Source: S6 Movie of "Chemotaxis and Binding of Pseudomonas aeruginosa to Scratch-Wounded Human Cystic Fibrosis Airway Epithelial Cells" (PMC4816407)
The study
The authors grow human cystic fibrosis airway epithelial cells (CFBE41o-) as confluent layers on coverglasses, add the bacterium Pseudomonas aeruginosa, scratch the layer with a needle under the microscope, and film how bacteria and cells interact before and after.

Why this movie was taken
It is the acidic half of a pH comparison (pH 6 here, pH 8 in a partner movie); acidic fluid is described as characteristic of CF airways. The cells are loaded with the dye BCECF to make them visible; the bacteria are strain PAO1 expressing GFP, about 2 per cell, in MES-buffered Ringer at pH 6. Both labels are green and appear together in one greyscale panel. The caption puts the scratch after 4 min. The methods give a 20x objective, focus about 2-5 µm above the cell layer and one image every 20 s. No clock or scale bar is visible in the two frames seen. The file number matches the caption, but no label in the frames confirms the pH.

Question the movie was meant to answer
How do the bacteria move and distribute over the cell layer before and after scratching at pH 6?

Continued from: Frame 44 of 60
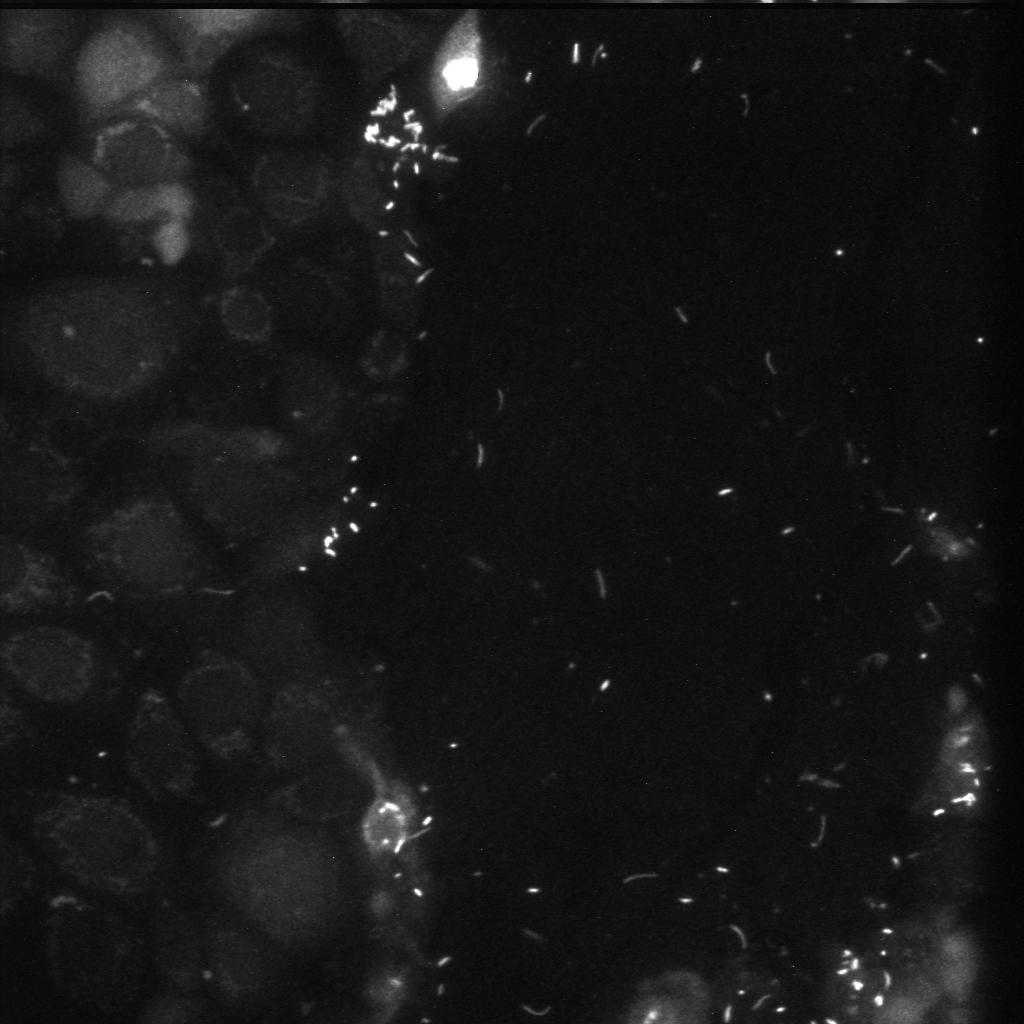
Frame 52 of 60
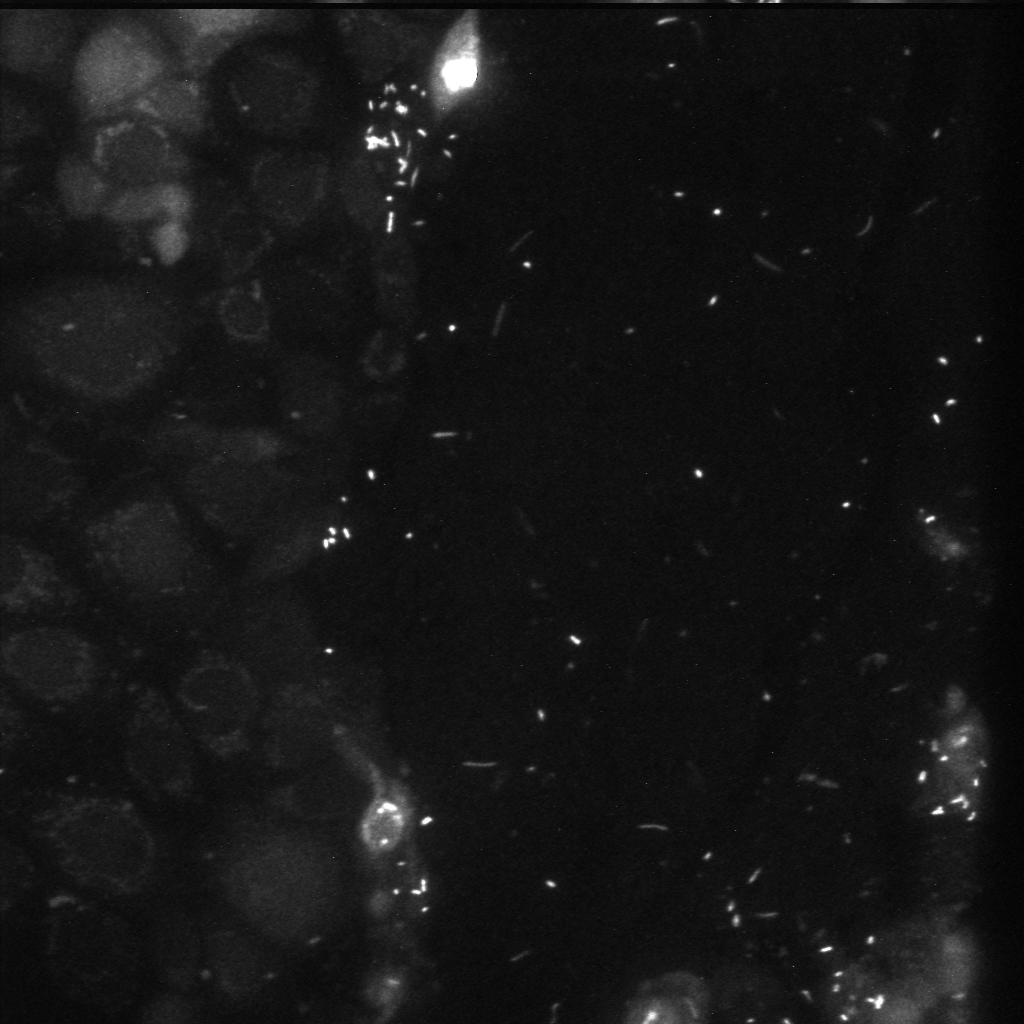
About 13 minutes after wounding, free-swimming *P. aeruginosa* settles towards a balance between arrival and departure, while the crowds on damaged cells go on losing members. Swimmers in the gap fluctuate but no longer clearly decline. Probably a weak attractant leak still slows departure, or swimmers are nearing their background density.

On the permeabilised margin cell, the crowd shrinks by about a third and opens into separate rods over the same remnant; the ring around the dark body becomes sparse but its centre is still empty. Bacteria that can separate this readily are not locked in a matrix, which argues against early biofilm. Retention differs elsewhere: the row midway along the edge shrinks to a small core that stays put, the crowd on the lowest fragments falls by more than a third, and one fragment across the gap holds about as many as before. At the far end of the margin the rounded body keeps a few bacteria and continues to brighten.

Near the crowded remnant, one sharply angled streak may be a swimmer turning abruptly, though two crossing paths could look alike. Intact cells stay sparsely occupied, and the margin has not advanced.

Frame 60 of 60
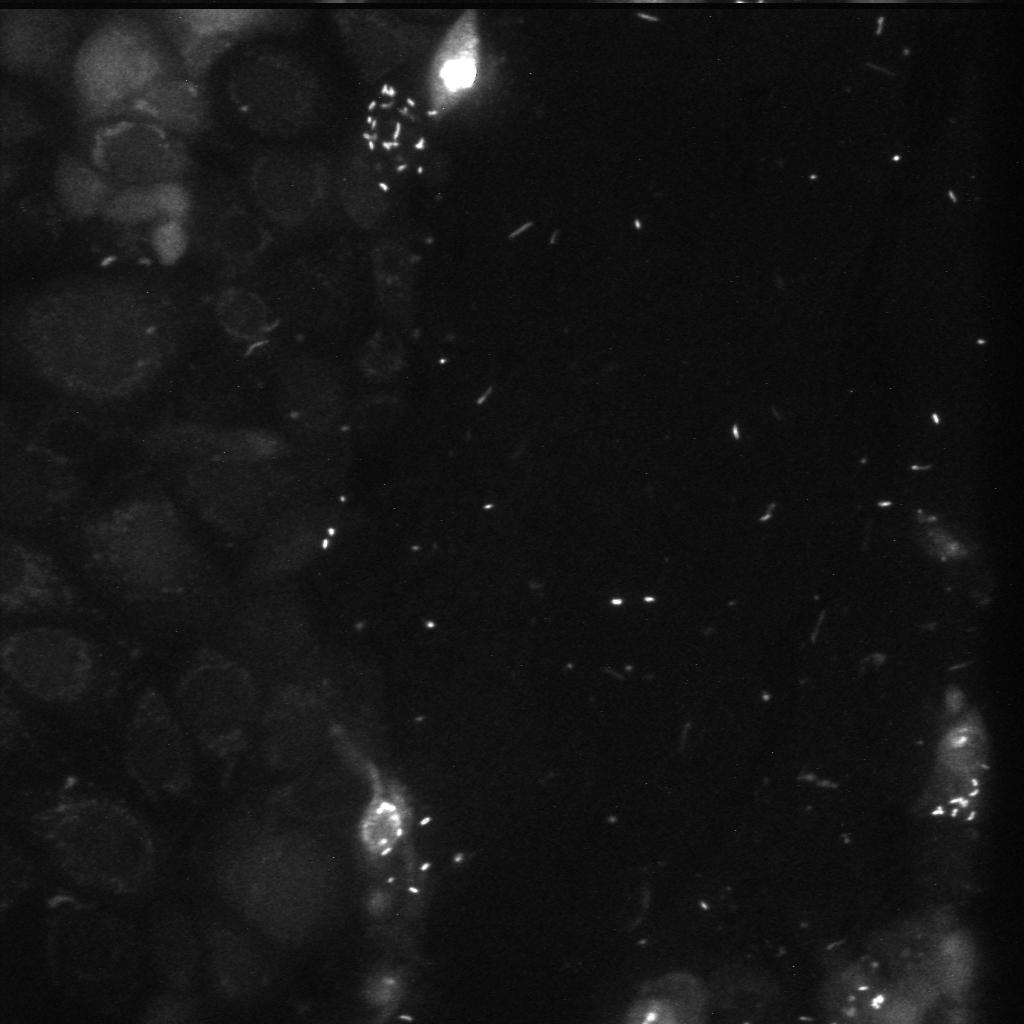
About 16 minutes after wounding, *P. aeruginosa* has largely stopped gathering at the wound and keeps only small groups on particular damaged cells. A few swimmers still cross the gap, fewer than a quarter of the peak, and long streaks have become rarer. The row midway along the edge shrinks to two or three rods, and the lowest fragments lose bacteria, while another fragment keeps a compact row at its base. Fading attractant and reversible attachment remain the likeliest causes, since some bacteria clearly still swim.

On the permeabilised margin cell, the remaining rods are well separated and mostly trace the same rounded outline as before, now with a few inside it. This remnant offers a lasting binding surface around a bleb or nucleus; single-plane images cannot prove entry. At the far end of the margin, a couple of rods join the rounded body, which itself continues to brighten, and the tapered cell's body stays bright while bacteria around it leave. Both look like nuclei of opened cells filling with a label.

Over the large, flat cell, the pivoting rod that had held on since the start leaves at about 18:10, so even long attachment was reversible. Intact cells keep much of their BCECF, slightly dimmed, and attract few bacteria; the margin never visibly advances. At this nominal pH 6, gathering is rapid and largely transient, with retention specific to damage.

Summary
Motile *P. aeruginosa* patrol the fluid over a CF epithelium and swim to injured cells, probably guided by material leaking from them. Until about 3 min 20 s the epithelium is continuous, and most bacteria come and go with no visible preference; a few stay attached, one pivoting in place until about 18:10. The scratch, between about 3:20 and 3:40, removes a broad strip of cells and leaves dye-depleted cells at the margin. Bacteria reach these within 20 to 40 s, and by 9:00 dense clumps sit on the margin and stranded fragments. At about 6:40 to 7:00 the influx also passes over intact cells, but bacteria stay only at damage. Division is too slow to explain this rise, so bacteria must arrive from the fluid. Swimmers in the gap peak between about 7:00 and 8:40, thin from about 9:00, and level off near 14:20; most crowds shrink more slowly. At 19:40 small groups remain on particular cell remnants, some outlining a rounded body. Fading attractant plus reversible attachment fits this course. Most cells behind the margin keep their BCECF, slightly dimmed, and the epithelium does not visibly close the gap.

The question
The movie answers this clearly for distribution and partly for movement. Before scratching, bacteria lie scattered over the layer, mostly changing sites between frames (1–11). After it, they concentrate on damaged margin cells and fragments, while others swim across the gap and, briefly, over intact cells (20–22, 28). Later, swimmers and most crowds decline, leaving local groups (44 and 60). Streaks show swimming, but 20 s intervals do not allow individual tracks, so directed chemotaxis is inferred; it is supported by the study's movie of a mutant lacking the PctA, B and C chemoreceptors, in which no crowd forms after wounding. One focal plane misses bacteria above. In the pH 8 partner, bacteria also crowd the wound within a few frames, so gathering is not confined to acid. That movie starts with several times more bacteria in focus, so this pair cannot show whether acid strengthens or weakens the response, and the frames do not confirm pH 6.

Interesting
1. Bacteria ring a dark, rounded body on a permeabilised margin cell from about 9:20 to the end, its centre empty until after 17:00 while rods in the ring exchange. It lies nearly its own width from that cell's earlier nuclear outline, so it may be a membrane bleb or a displaced nucleus. The persistence is well supported, the identity uncertain. Confocal stacks with nuclear and membrane dyes would tell.

2. Some opened cells develop bright bodies. In the tapered margin cell one appears within 20 s of the scratch, saturates and stays bright while bacteria leave; at the far end of the margin another brightens steadily to the end. In the pH 8 partner many rounded bodies with brighter inner spots do the same, and in another movie of the study nuclei of wounded cells take up propidium iodide. Nuclei filling with an unidentified label are therefore likelier than packed bacteria, although early rods contribute. Spectrally separate labels and less saturated exposure would decide.

3. Recruitment is transient, but retention varies by site, perhaps because leakage fades while binding surfaces differ. The decline is convincing, because rods stay bright as their number falls; the cause is less certain. A pilus-less mutant of strain PAK still gathers in this study, and in other work flagella bind the basolateral epithelial surface (PMC3320588), so pili need not hold the crowds. Adding lysate late would separate attraction from adhesion.

